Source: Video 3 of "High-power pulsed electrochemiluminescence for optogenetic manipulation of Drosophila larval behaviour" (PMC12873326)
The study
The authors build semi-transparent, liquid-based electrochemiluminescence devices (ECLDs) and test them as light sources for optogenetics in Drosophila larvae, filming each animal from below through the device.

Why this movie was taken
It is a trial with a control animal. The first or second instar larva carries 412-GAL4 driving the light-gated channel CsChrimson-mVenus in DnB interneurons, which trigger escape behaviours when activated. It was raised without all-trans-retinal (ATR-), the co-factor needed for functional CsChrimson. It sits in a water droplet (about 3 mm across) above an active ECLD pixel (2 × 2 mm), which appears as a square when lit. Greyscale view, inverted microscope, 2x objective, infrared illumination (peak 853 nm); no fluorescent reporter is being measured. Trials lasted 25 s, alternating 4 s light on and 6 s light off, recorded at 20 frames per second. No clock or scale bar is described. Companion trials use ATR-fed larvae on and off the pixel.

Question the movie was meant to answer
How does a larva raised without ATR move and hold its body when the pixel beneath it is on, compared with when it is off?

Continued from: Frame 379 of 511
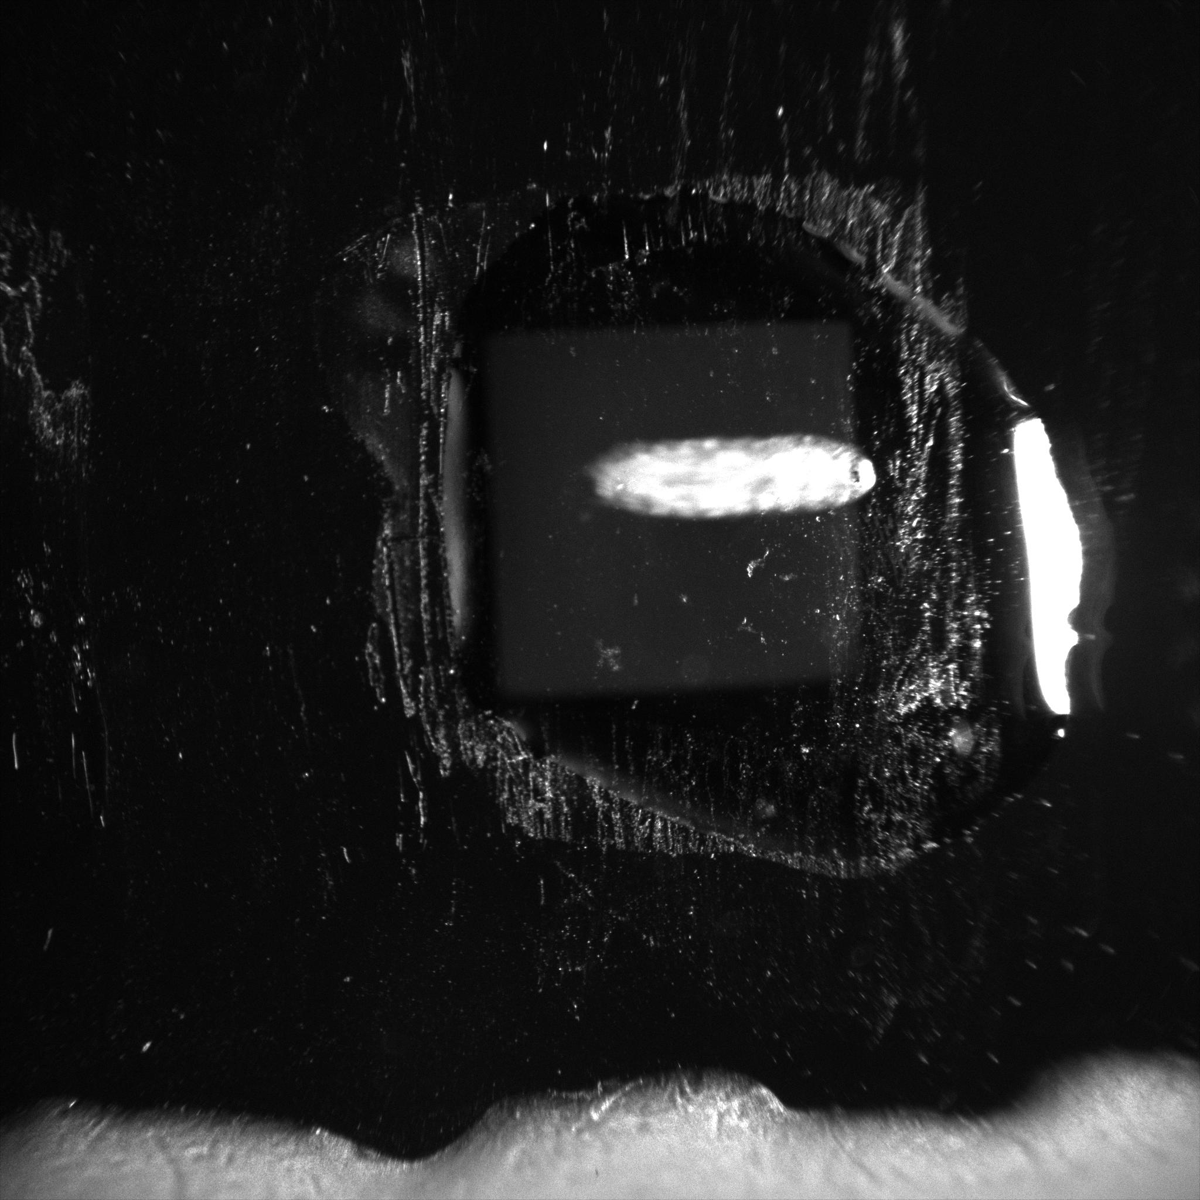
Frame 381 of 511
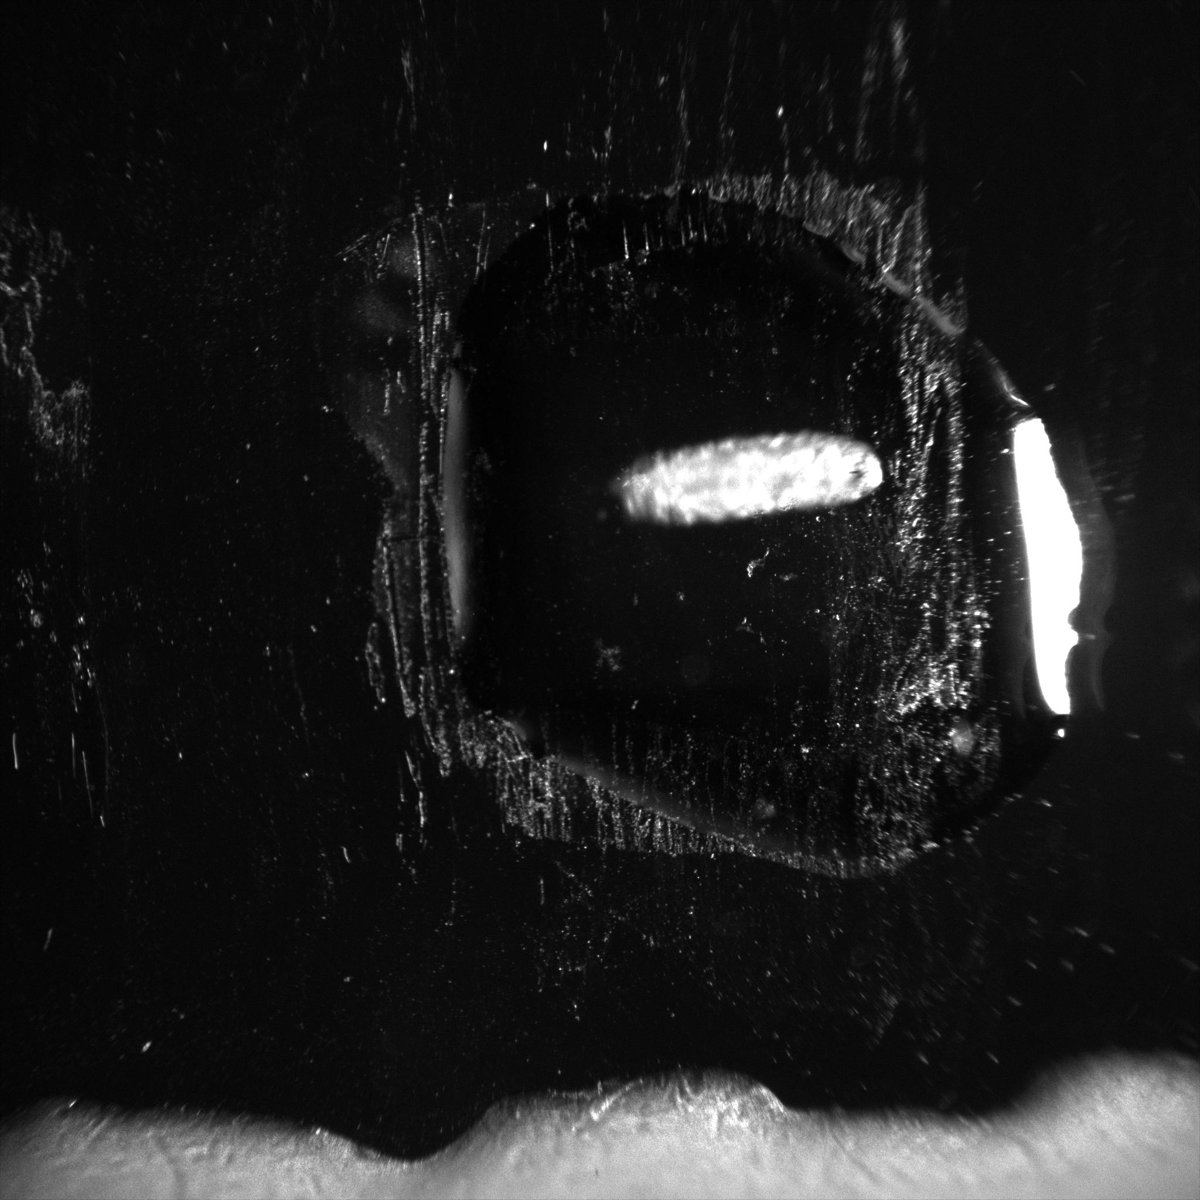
The larva draws its trunk toward its head as the second pulse ends at about 19.0 s, continuing the back-and-forth shortening seen under light. The tail moves in by about 80 µm while the pixel is still lit, then by a similar distance in the step to darkness. The head edges forward by only about 40 µm, mostly in the first step. The body becomes about 8% shorter and slightly plumper. As in the strokes just before, longitudinal muscles in the front segments probably do most of the shortening and pull the trunk along. The body also pivots by about 4°, and the tail looks streaked, probably because it is starting to swing sideways; tilting may contribute, and losing the pixel light dims the tail's edge.

Because this stroke began before offset, it is not triggered by darkness. The larva has no C-bend to release, as at the first offset, which fits weak or absent CsChrimson drive without retinal. One dark frame cannot rule out a later off response; a C followed the first offset by about half a second, so the same interval now tests whether that was coincidence.

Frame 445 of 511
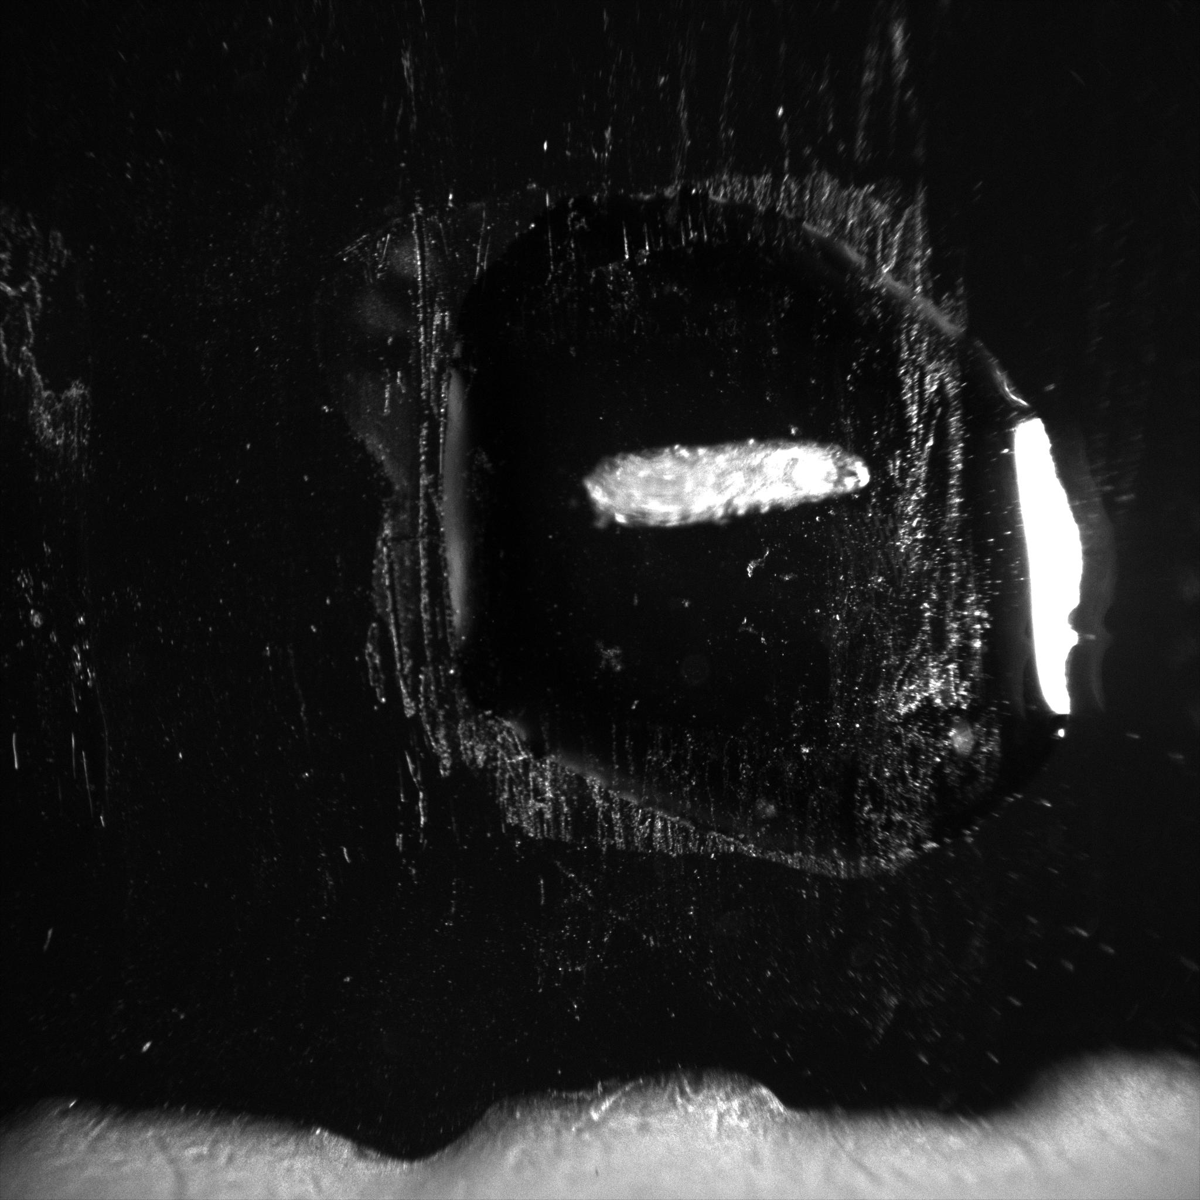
The larva stays free of any C-bend through the first 3.2 s of darkness. In the first 0.2 s the tail swings about 0.25 mm sideways, pivoting the still-short body by some 10°. Half a second after offset, when a C followed the first pulse, it remains nearly straight, so that earlier bend looks more like coincidence than a reliable off response.

By about 1 s after offset the body is roughly 10% longer, mostly because the likely head reaches outward and narrows. Longitudinal muscles in the front segments probably relax after the shortening stroke, letting fluid pressure extend them. The animal then holds most of this length for over a second, with segmental folds sharp along both flanks, while slowly pivoting back.

From about 20.6 s the body shifts tailward by nearly 0.2 mm, with bumps along the trunk moving together. This fits passive drift or a weak backward push better than backward crawling, since no contraction wave can be followed. At the end the head draws in slightly and the rear blurs lengthwise, suggesting that another stroke is starting. Quiet extension in darkness resembles that under light, reinforcing the view that light does not set posture here.

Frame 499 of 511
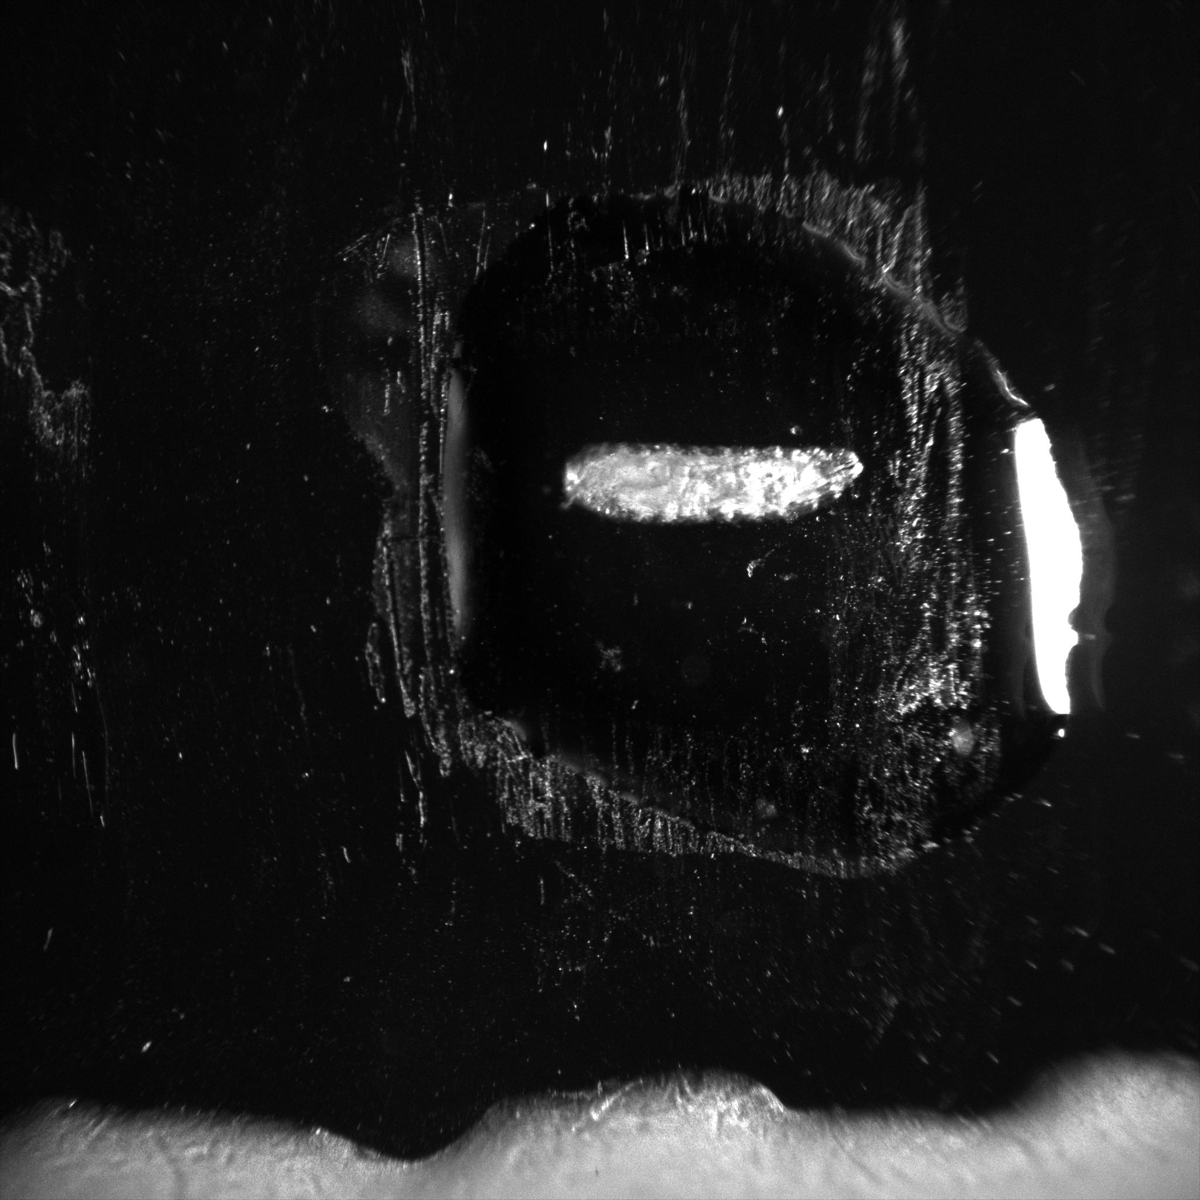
The larva makes one brief, shallow C in darkness about 3.6 s after offset, then spends most of the remaining dark period extended, so bending continues without light. Within about 0.45 s the head turns toward the same flank as in its earlier Cs and blunts, the front of the trunk arches, and the end-to-end distance falls by roughly 12%, probably as anterior longitudinal muscles shorten on the concave side. No tracheal line comes into view, so this bend involves little axial twist. The trunk is nearly straight again by about 23.1 s and lengthens until about 24.0 s, while the body pivots back by some 12°.

A smaller stroke follows. The head draws in, showing dark marks that fit mouth hooks, then reaches out into a tapered tip, changing body length by about 5%. No segmental wave or complete roll can be followed.

A C also appeared about 3.7 s after the first offset, but two events cannot establish a link to light. From about 24.6 s the reaching head is turned some 15° toward the opposite flank. At about 24.9 s the larva is therefore extended but already slightly bent before the third pulse.

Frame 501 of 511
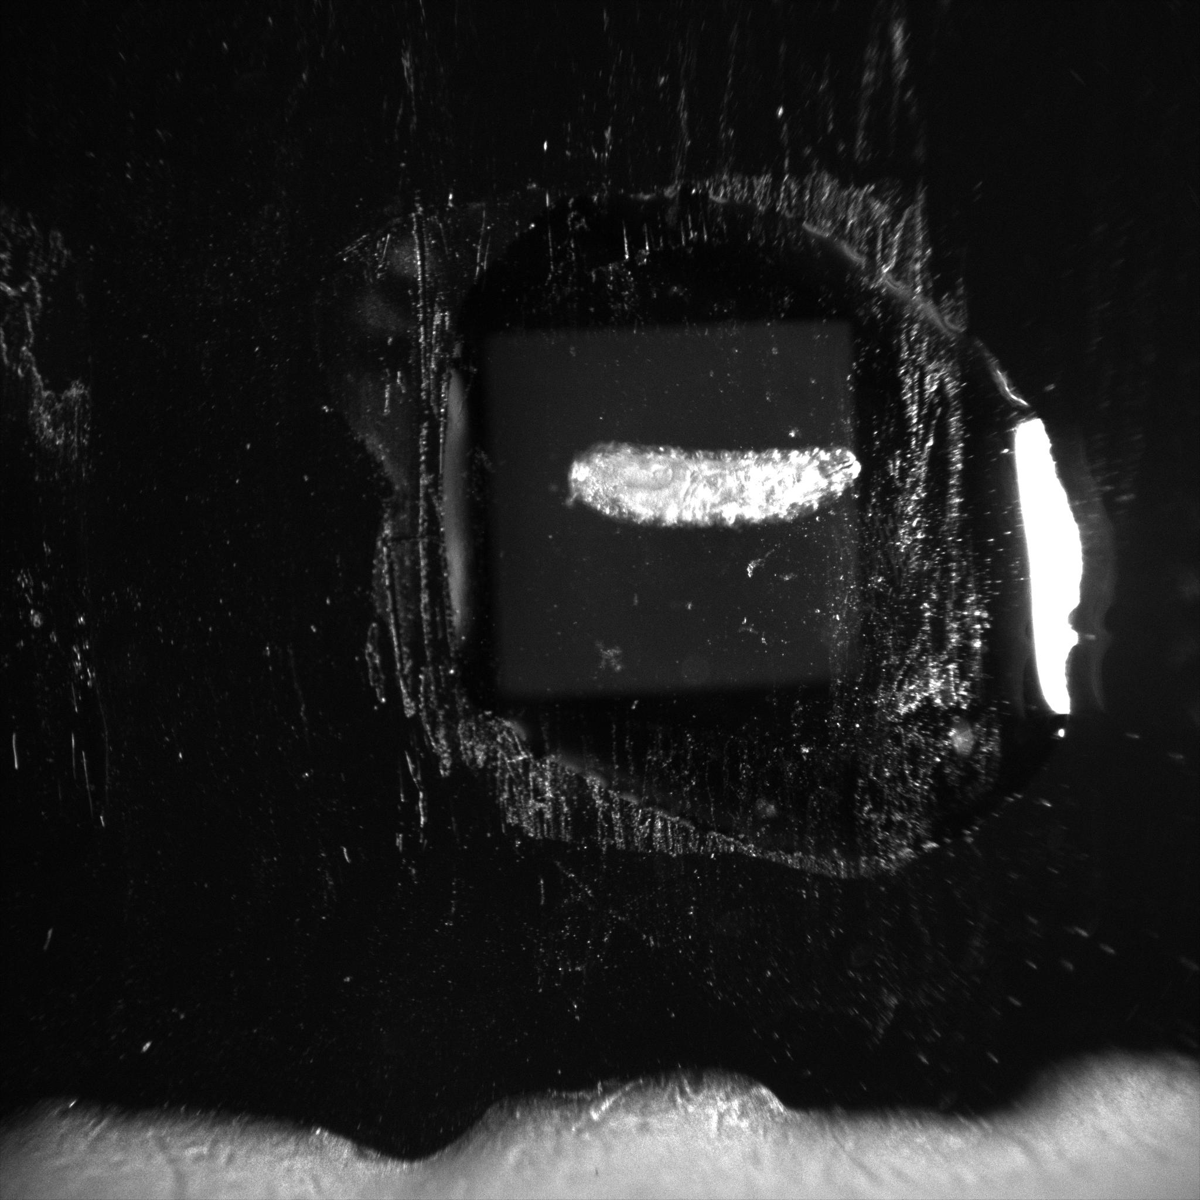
The larva meets its third light pulse, at about 25.0 s, already slightly bent, and shows no abrupt C or roll. Its head had turned toward one flank in darkness, and over the two frame steps the rest of the trunk begins to bow the same way. The body shortens by about 2 to 3%: the likely tail draws in by some 30 µm while the head tip moves less. Longitudinal muscles on the concave flank are probably starting to contract in the trunk. More than half of the tail's retraction comes in the step before the square appears, so this movement cannot have been triggered by the light.

Dark streaks at the tapered tip again fit mouth hooks. That tip lies at or just beyond the pixel's edge, leaving nearly all of the trunk and probably the ventral nerve cord over the light.

As at the earlier onsets, one lit frame cannot test for DnB drive. Only about half a second of recording remains, so this pulse can reveal a prompt response but not a sustained one.

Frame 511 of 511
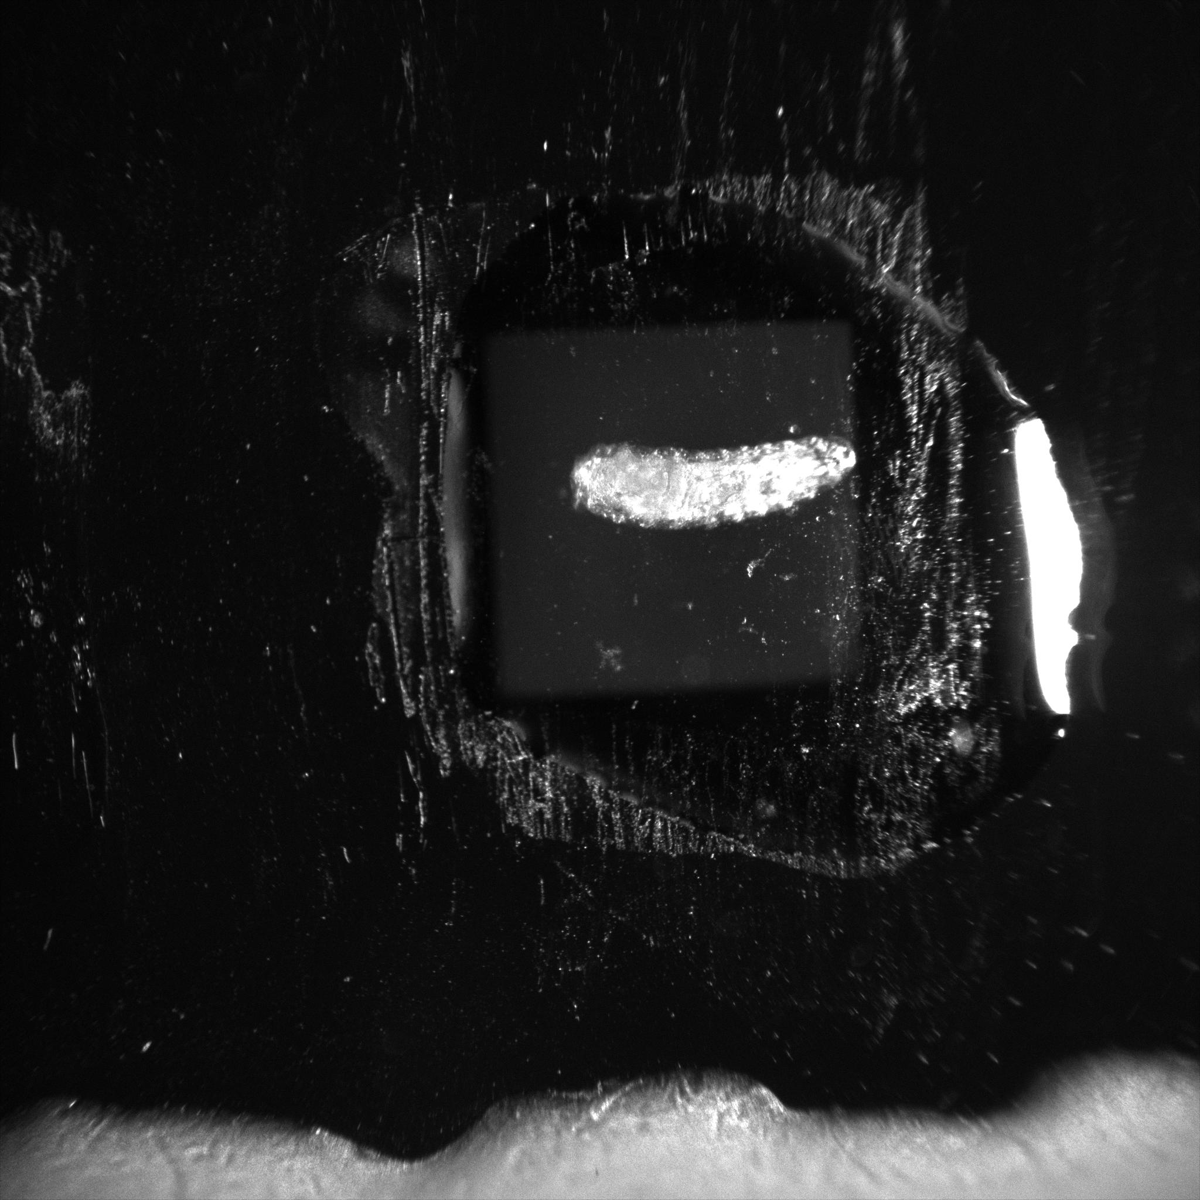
The larva continues the slight bend it had begun before the third pulse, and half a second of light does not turn it into a tight C or a roll. Over about 0.35 s the head end swings roughly 80 µm toward the concave flank while the tail stays almost in place. The body shortens by only about 3%, and the head then eases back slightly by about 25.5 s. The added curvature lies mainly in the middle and rear of the trunk, since the front was already turned, so longitudinal muscles there on that flank probably contract and begin to relax. This flank is opposite to the one that shortened in the earlier Cs, but the larva has bent that way in darkness too. A small light effect on this bend cannot be excluded.

Across two full pulses and this brief start, the larva bends, stretches and pivots in both light and dark, without a sustained C or a complete roll that can be followed. This fits mostly non-functional CsChrimson without retinal and shows no obvious escape response to the device itself. One animal cannot exclude weak effects, and the ATR-fed companion trials are needed to attribute any light response to DnB activation.

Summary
The larva moves by contracting longitudinal muscles against a fluid-filled body: shortening on one flank bends it, and relaxation lets internal pressure extend it again. From other work, DnB interneurons promote C-bending and rolling (PMC5869015). Here they express CsChrimson, but without retinal most channels should not respond to light.

In the first 5 s of darkness the larva made Cs at about 1.3 and 4.3 s, bent the opposite way between them, stretched and straightened. During the first pulse (5–9 s) it extended, pivoted and made one shallow rear bend from about 7.1 to 7.8 s. In the dark it curled into Cs at about 9.5 and 12.7 s, with a strong opposite bend at 10.8 s. In the second pulse (15–19 s) it formed a broad C by 15.7 s, bent the opposite way near 17 s, then stayed straight from about 17.65 s while its front segments shortened and lengthened and the trunk slid to and fro as a unit. Darkness brought mostly quiet extension and one shallow C near 22.5 s. A slight bend begun about 0.4 s before the third pulse (25 s) continued without deepening much. The larva rocked about its long axis in several Cs, but made no complete roll and no crawling wave could be followed.

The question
The larva moves in much the same way with the pixel on or off: it bends, straightens, stretches and pivots, and holds no C throughout a pulse. It lies nearly straight at the first onset (frame 101), curls clearly in darkness (frames 191 and 255), and is straight late in the second pulse (frame 379). Bends already under way at the second and third onsets (frames 301 and 501) began before the light.

The companion movie of an ATR-fed larva on the pixel shows what a response can look like: its shallow resting bend tightens into a deep C about 0.7 s after the first onset, stays curled for the rest of the pulse and opens within about a second of darkness. Another companion larva, filmed without light, curls deeply on its own, so a C by itself is not evidence of activation.

The movie answers partly. It clearly shows no strong, sustained escape response. Two full pulses and half a second of a third, in one animal that bends spontaneously, cannot exclude weak effects, such as on the C that starts about 0.4 s after the second onset.

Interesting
1. The larva's six Cs, at about 1.3, 4.3, 9.5, 12.7, 15.7 and 22.5 s, all curve to the same side, and their spacing is near 3 s or roughly twice that, across dark and light. This could reflect an intrinsic bending rhythm with skipped cycles, or a side bias. Confidence is moderate for the bias and low for the rhythm. Long recordings in constant darkness, scoring interval and side, would test it.

2. Bending is coupled to partial axial rotation: a dark line, probably a tracheal trunk, comes in from the convex flank as the C forms (frames 190, 191 and 253–255), reaches nearly mid-body, and slides back to the same flank as the C opens. It moves less in the lit C at 15.7 s and is not seen in the one near 22.5 s. This may be passive rocking of a curved body in water, or an incomplete start of the rolling motor pattern. Confidence is high for a partial turn and return, low for its cause. Side-view imaging with labelled tracheae, plus muscle calcium imaging, could separate these.

3. As a C releases, the rear straightens or turns slightly to the other side about half a second or more before the head does (about 1.7, 10 and 16 s). In these three cycles the head then swings over into an opposite bend. The switch of bending side may therefore spread from tail to head. Confidence is low to moderate, since head mechanics or tilt could mimic this. Segmental muscle calcium imaging on both flanks would test it.

